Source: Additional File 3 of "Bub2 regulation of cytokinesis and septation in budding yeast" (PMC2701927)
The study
The authors ask whether Bub2, which together with Bfa1 negatively regulates the mitotic exit network GTPase Tem1, influences actin ring formation, actomyosin ring contraction and septation in budding yeast. They compare wild-type cells, deletion mutants and cells overexpressing Bub2.

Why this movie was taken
It is the example of Bub2 overexpression in the live imaging of myosin. The cells (W303 background, strain KSY132) carry Myo1-GFP (green), which reports type II myosin at the bud neck, and T7- and 6His-tagged Bub2 under the galactose-inducible GAL1 promoter. They were arrested in G1 with alpha factor while galactose was added for three hours, washed to release them from arrest, and filmed on an agarose pad. Single green-channel view by fluorescence microscopy with a 100x objective; the caption refers to two cells. One frame per minute; the printed clock runs from 00:05:00 to 00:15:00 (h:min:s). No scale bar is given.

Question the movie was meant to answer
With Bub2 overexpressed, how does the Myo1-GFP signal at the bud neck change in size, shape and brightness over time, and over how many minutes?

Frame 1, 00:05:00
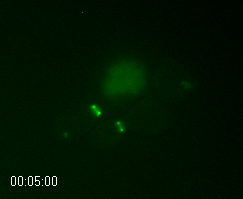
Two budding yeast cells hold Myo1 rings at their bud necks, apparently assembled and still open. Each ring is seen edge-on, so the near-circular band of myosin II appears as two bright spots, where the line of sight runs along the ring, joined by a dimmer bar. The two rings span similar widths, though one carries nearly twice the Myo1-GFP. The cytoplasm glows just enough to outline the cell with the dimmer ring: its bud is already roughly three-quarters of the mother's diameter, as expected late in the cycle. Beside the brighter ring only one faint, elongated compartment is in view.

From other work, Myo1 is recruited to the septin-marked neck around bud emergence and waits there through most of the cycle. Actin joins late in mitosis; the ring then contracts over several minutes while chitin synthase builds the primary septum behind it. The mitotic exit network, switched on by Tem1-GTP, promotes these late steps. Bub2-Bfa1 acts as a GAP that holds Tem1 inactive (PMC6222586), so excess Bub2 might delay, block or distort contraction. An open ring alone does not show inhibition, since Myo1 also waits there in normal cells.

Fainter patches at two other sites, one near the far end of the elongated compartment, may be weak or out-of-focus Myo1. The diffusely glowing body lies directly across the brighter ring from that compartment, so it may be its out-of-focus or autofluorescent partner. The test is whether these rings now narrow symmetrically, stall or simply fade.

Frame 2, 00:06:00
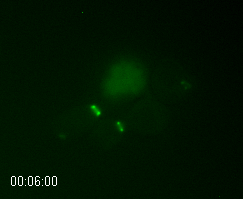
Neither bud-neck ring has begun measurable contraction. In both cells, the paired Myo1 spots keep their separation and the bar between them persists, with little change in brightness, so myosin II is being held at the neck without obvious closure or disassembly. In other work, budding yeast rings close over roughly 5 to 10 minutes, so one minute could hide a slow start. This pause fits either normal waiting before mitotic exit or Tem1 held inactive by excess Bub2.

The fainter sites are less steady. The patch in the neighbouring cell now resolves into small puncta around a partial loop, which could be a sparse Myo1 ring seen obliquely, though a slight focus change could also reveal this. The other patch has dimmed, spread and shifted while the bright rings stayed put, so whole-field drift is not the cause. It is probably weakly anchored or moving through focus, which makes my suggestion of a young bud site less secure there.

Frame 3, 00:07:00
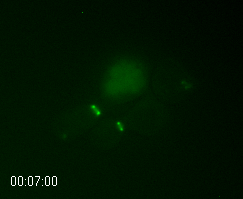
Both cells still hold open Myo1 rings at their necks, so clear contraction has not begun. In the brighter ring the spacing between the paired spots is unchanged. In the dimmer ring the spots sit perhaps a tenth closer, mainly because one edge has moved inward. That could be the first step of closure, but a shift this small could also come from slight tilt or focus change, so it needs to continue before it counts. Its spots are as bright as before, as expected if myosin II is being kept in the ring.

The brighter ring, by contrast, has lost nearly a fifth of its Myo1 signal in this minute without narrowing, clearly more than its neighbour. Bleaching should dim both rings alike, so some myosin is probably leaving this neck before it contracts. In other work, one pool of Myo1 is tethered to septins by Bni5, which leaves the neck before cytokinesis, while Iqg1 holds the rest (PMC12591035); whether that is the pool being lost here is a guess.

The two necks need not be synchronous, since alpha-factor release leaves cells minutes apart, so a difference between them would not by itself reveal Bub2's effect.

The weak patch in the bright-ring cell has shifted again and changed shape, which favours a mobile or out-of-focus structure over a septin-anchored ring. The sparse loop in the neighbouring cell is essentially unchanged.

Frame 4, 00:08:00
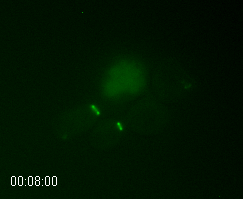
The cell with the dimmer ring has probably begun contracting its actomyosin ring. Its paired Myo1 spots have drawn closer for a second minute, the ring narrowing by roughly a sixth in this interval, and both edges have moved inward, as expected if it narrows around its whole circumference. Its total Myo1 signal has hardly changed, so the bar stands out more: myosin II is staying in the ring as it shrinks. The brighter ring keeps its full spacing but has lost about another quarter of its signal, so it is shedding Myo1 while still open. Its neighbour's steady total over the same minute argues against bleaching.

Both bars also look thinner, which suggests a small shared focus or tilt change; the unchanged width of the brighter ring argues against this explaining the narrowing. If it continues, excess Bub2 has not blocked the start of closure in this cell. Whether Tem1 inhibition slows it, or holds back the other ring, remains open.

The sparse loop in the neighbouring cell has lost part of its signal, with too little left to separate myosin loss from defocus.

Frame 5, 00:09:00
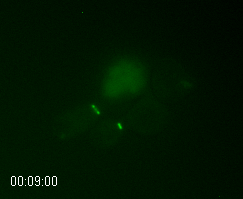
The second cell is now clearly contracting its actomyosin ring: the paired Myo1 spots have drawn in for a third minute, and the ring has narrowed by about another fifth, to roughly 60% of its starting width. Both edges moved inward, and the spots have nearly merged into a short, evenly bright bar. Its total Myo1 signal has fallen by about the same fraction as its width, so myosin II is now leaving about as fast as the ring shrinks and its density stays roughly constant; the even brightness comes partly from spots this close blurring together. Fading in place would have kept the ring's width. At this pace closure would fit the usual several minutes, so excess Bub2 is not grossly slowing contraction here, perhaps because Tem1 has already been activated.

The neighbouring ring, initially the brighter, keeps its full width but holds only about 40% of the Myo1 signal it began with, and its bar looks thinner and patchier. Bleaching cannot account for this, since the glowing body has barely dimmed; defocus would broaden the bar rather than thin it. Myo1 is therefore probably leaving this neck ahead of contraction. Asynchrony still explains the later start as well as Bub2 inhibition does.

The weak loop elsewhere has blurred into a haze, probably through defocus.

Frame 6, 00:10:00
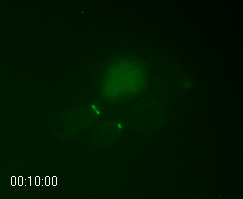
The second cell has nearly finished closing its actomyosin ring. The short Myo1 bar has collapsed into a compact oval near its former midpoint, so both edges have converged and closure looks roughly symmetric. From the first hint at 00:07:00, this took only three to four minutes, so excess Bub2 has neither blocked nor obviously slowed contraction here. The oval is also dimmer than the bar it replaced, even though shrinkage should concentrate myosin. Myo1 is therefore probably now leaving the ring faster than it is compacted, as in normal late disassembly, although bleaching may contribute. The remaining opening is too small to resolve, so complete closure is not shown.

The neighbouring ring may be starting to contract: its spots sit about a tenth closer, with both edges slightly inward and a more continuous bar between them. A tilt or focus change could do the same, so this needs to continue. If it does, that cell was simply later in its cycle rather than arrested.

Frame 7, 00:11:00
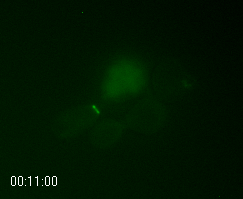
The second cell has finished the Myo1 phase of cytokinesis: its compact oval has vanished from the neck, leaving no visible remnant. The neighbouring ring stays sharp and the sparse loop elsewhere has resolved back into puncta, so field-wide defocus or bleaching does not explain the loss. Because the signal narrowed to a near-point first, this is most likely closure followed by rapid disassembly, with myosin dispersing or being degraded once the ring closed. The whole course took about four minutes from the first hint at 00:07:00, so excess Bub2 did not prevent timely closure here. Septum completion and cell separation cannot be judged from Myo1.

The neighbouring ring is now probably contracting too: it has narrowed by about another tenth, to roughly 85% of its starting width, mostly because one edge moved inward as the spot there dimmed. It stays as thin and sharp as before, so defocus is an unlikely cause. Its large loss of Myo1 came before this narrowing and has slowed to about a tenth in this minute, as if a loosely held pool had already gone and the remainder is what contracts.

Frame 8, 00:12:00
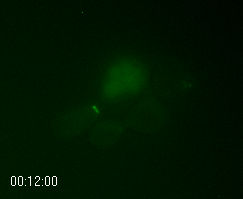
The remaining cell is now contracting its actomyosin ring. The ring has narrowed by nearly a fifth in this minute, with both edges moving inward, leaving roughly 70% of the starting width. The bar is no thicker than before, so defocus does not explain the change. This third successive narrowing makes contraction much more likely than tilt, with onset around 00:10:00, some three minutes after the second cell's. The earlier wait therefore fits asynchrony after release better than a permanent Bub2 block, although a modest delay in mitotic exit cannot be excluded, because nothing here marks when these cells entered anaphase.

The ring lost more than a quarter of its Myo1 signal as it shrank, so myosin is leaving at least as fast as it is compacted, with little help from bleaching.

The sparse loop elsewhere has dimmed to a few puncta without closing progressively. A barely detectable spot lies at the second cell's former neck, on the bud side. It could be a Myo1 remnant left after closure, or new Myo1 beside the old division site, and needs to persist before it counts.

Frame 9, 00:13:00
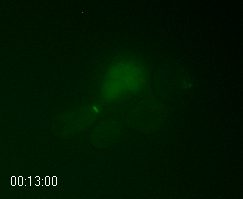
The remaining cell is continuing to contract its actomyosin ring. The Myo1 bar has shortened by about another sixth, with both edges moving inward by similar amounts, to a little under 60% of its starting width. This fourth successive narrowing makes contraction secure: tilt would not produce such a sustained trend from both sides, and the nearly fixed midpoint argues against drift. The edge spots have largely merged into a short bar, partly because they now sit close to the optical limit. About a third of the remaining Myo1 signal went in this minute, twice the fractional loss of width, so myosin II is now leaving the ring faster than it is compacted; bleaching is too slow to account for it.

The second cell was at a comparable width at 00:09:00, about two minutes after its first hint; this one took about three. With one-minute sampling and uncertain onsets, that is too small a difference to assign to Bub2.

The sparse loop elsewhere is down to one clear punctum in haze. The faint spot seen at the second cell's former neck at 00:12:00 is not detectable now, so it does not yet count as a Myo1 remnant or new recruitment.

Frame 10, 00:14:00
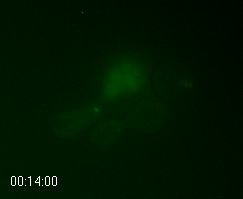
The remaining cell has nearly finished closing its actomyosin ring. The short Myo1 bar has collapsed within a minute into a compact, slightly elongated spot near its former midpoint, so both sides of the ring have converged and closure again looks roughly symmetric. About half of the remaining Myo1 signal was lost in this minute, so myosin II is leaving faster than it is being compacted, as in the second cell at 00:10:00. The spot is also softer, so a focus change may contribute, but that would not by itself shorten the bar. Any remaining opening is below what can be resolved.

This stage came about four minutes after the first hint of narrowing, against about three in the second cell, a difference within the sampling uncertainty. Excess Bub2 has therefore not prevented near-complete closure in either cell.

The sparse loop again shows two puncta, so its recent dimming was at least partly focus. A faint spot is back at the second cell's former neck, in the same place on the bud side as at 00:12:00 and now clearer. The return to one place favours a real structure over noise: probably a little Myo1 left after closure, or newly recruited beside the old division site, where haploid yeast often bud next.

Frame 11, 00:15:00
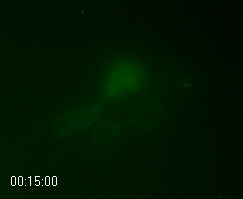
The remaining cell has now also finished the Myo1 phase of cytokinesis: the compact spot has gone from the neck within a minute, leaving only a faint haze slightly brighter than the cytoplasm, to which the glowing body across the neck probably contributes. That body now tapers to this neck, which supports its being the other half of this dividing cell. The sparse loop elsewhere is still visible as a small arc, which argues against field-wide bleaching. Cell outlines suggest a slight focus change, and no later frame confirms the loss, but narrowing to a near-point followed by disappearance repeats the second cell's course. Myosin II has therefore probably dispersed or been degraded after closure.

This cell took about five minutes from its first hint of narrowing at 00:10:00, against about four in the other. Both rings shrank roughly symmetrically, but this one had shed more than half its Myo1 before narrowing, whereas the second lost most of its Myo1 after narrowing was under way. Excess Bub2 thus did not stop contraction once these cells reached it; whether it delayed mitotic exit or affected septation cannot be judged here.

The spot at the second cell's former neck has blurred into a faint smear, so whether it is a Myo1 remnant, new recruitment or neither stays open.

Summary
Two budding yeast cells each began with an open myosin II ring at the bud neck, seen edge-on as paired Myo1 spots joined by a bar. In other work, Myo1 waits at the septin-marked neck until mitotic exit signalling helps trigger contraction, while septum grows behind the closing ring. The ring with less Myo1 went first: it narrowed slightly at 00:07:00, clearly from 00:08:00 to 00:09:00, collapsed to a compact oval by 00:10:00 and was gone by 00:11:00. The brighter ring held its width until about 00:10:00 but meanwhile lost more than half its Myo1 signal; it narrowed unmistakably from 00:12:00 to 00:13:00, reached a spot at 00:14:00 and was gone by 00:15:00. Both closed roughly symmetrically around nearly fixed midpoints, then probably disassembled. The offset of about three minutes fits imperfect synchrony after release. A sparse loop in a neighbouring cell persisted without closing, so the losses were not field-wide bleaching.

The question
In both cells, the Myo1 signal shortens from two spots joined by a bar, to a short bar, to a compact dot, then disappears. Total signal falls instead of building up. In the first ring to close, peak brightness held until 00:09:00 and most of the loss came in the last two minutes; in the other, dimming came first and narrowing later. From first hint to disappearance takes about four minutes in one cell (00:07:00–00:11:00) and five in the other (00:10:00–00:15:00), each uncertain by about a minute. The movie answers the descriptive question clearly; 00:05:00, 00:08:00, 00:10:00, 00:13:00 and 00:15:00 show it best, though the final loss has no later confirming frame. It only partly addresses Bub2's effect. In the paper's companion movies, judged the same way, the wild-type ring took about eight minutes and the bub2Δ ring about four, so contraction with excess Bub2 is neither blocked nor visibly slow. With one or two cells each, a speed difference cannot be claimed, and altered mitotic exit timing or septation defects remain untested.

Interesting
1. The brighter ring fell to about 40% of its starting signal by 00:09:00 at full width, while the cytoplasmic glow of the elongated compartment beside it rose by about half; other cells' glow changed much less. Bleaching is too small to explain the loss. Myo1 may be released before contraction, perhaps the septin-tethered pool held by Bni5, which leaves the neck before cytokinesis (PMC12591035). Confidence is moderate for the loss and low for the cause, since this compartment may also have come into focus. Z-stacks with a Bni5 marker, plus FRAP of waiting and contracting rings, would test it.

2. The compartment beside the brighter ring is elongated and tapers toward its neck; the glowing body across the ring, which later tapers to the same neck, is probably its partner. The shape could be a remnant of alpha-factor-induced polarized growth, or prolonged bud growth during delayed mitotic exit. It is fairly clear late in the movie, but the cause is a guess. Brightfield filming from release, with and without galactose and with a spindle marker, would separate these.

3. After the second cell's ring had gone, a faint spot appeared at its former neck at 00:12:00 and again, more clearly, at 00:14:00. It could be a Myo1 remnant or early recruitment beside the old division site. Confidence is low, since it was absent at 00:13:00. Longer imaging in three dimensions with a septin marker would tell.

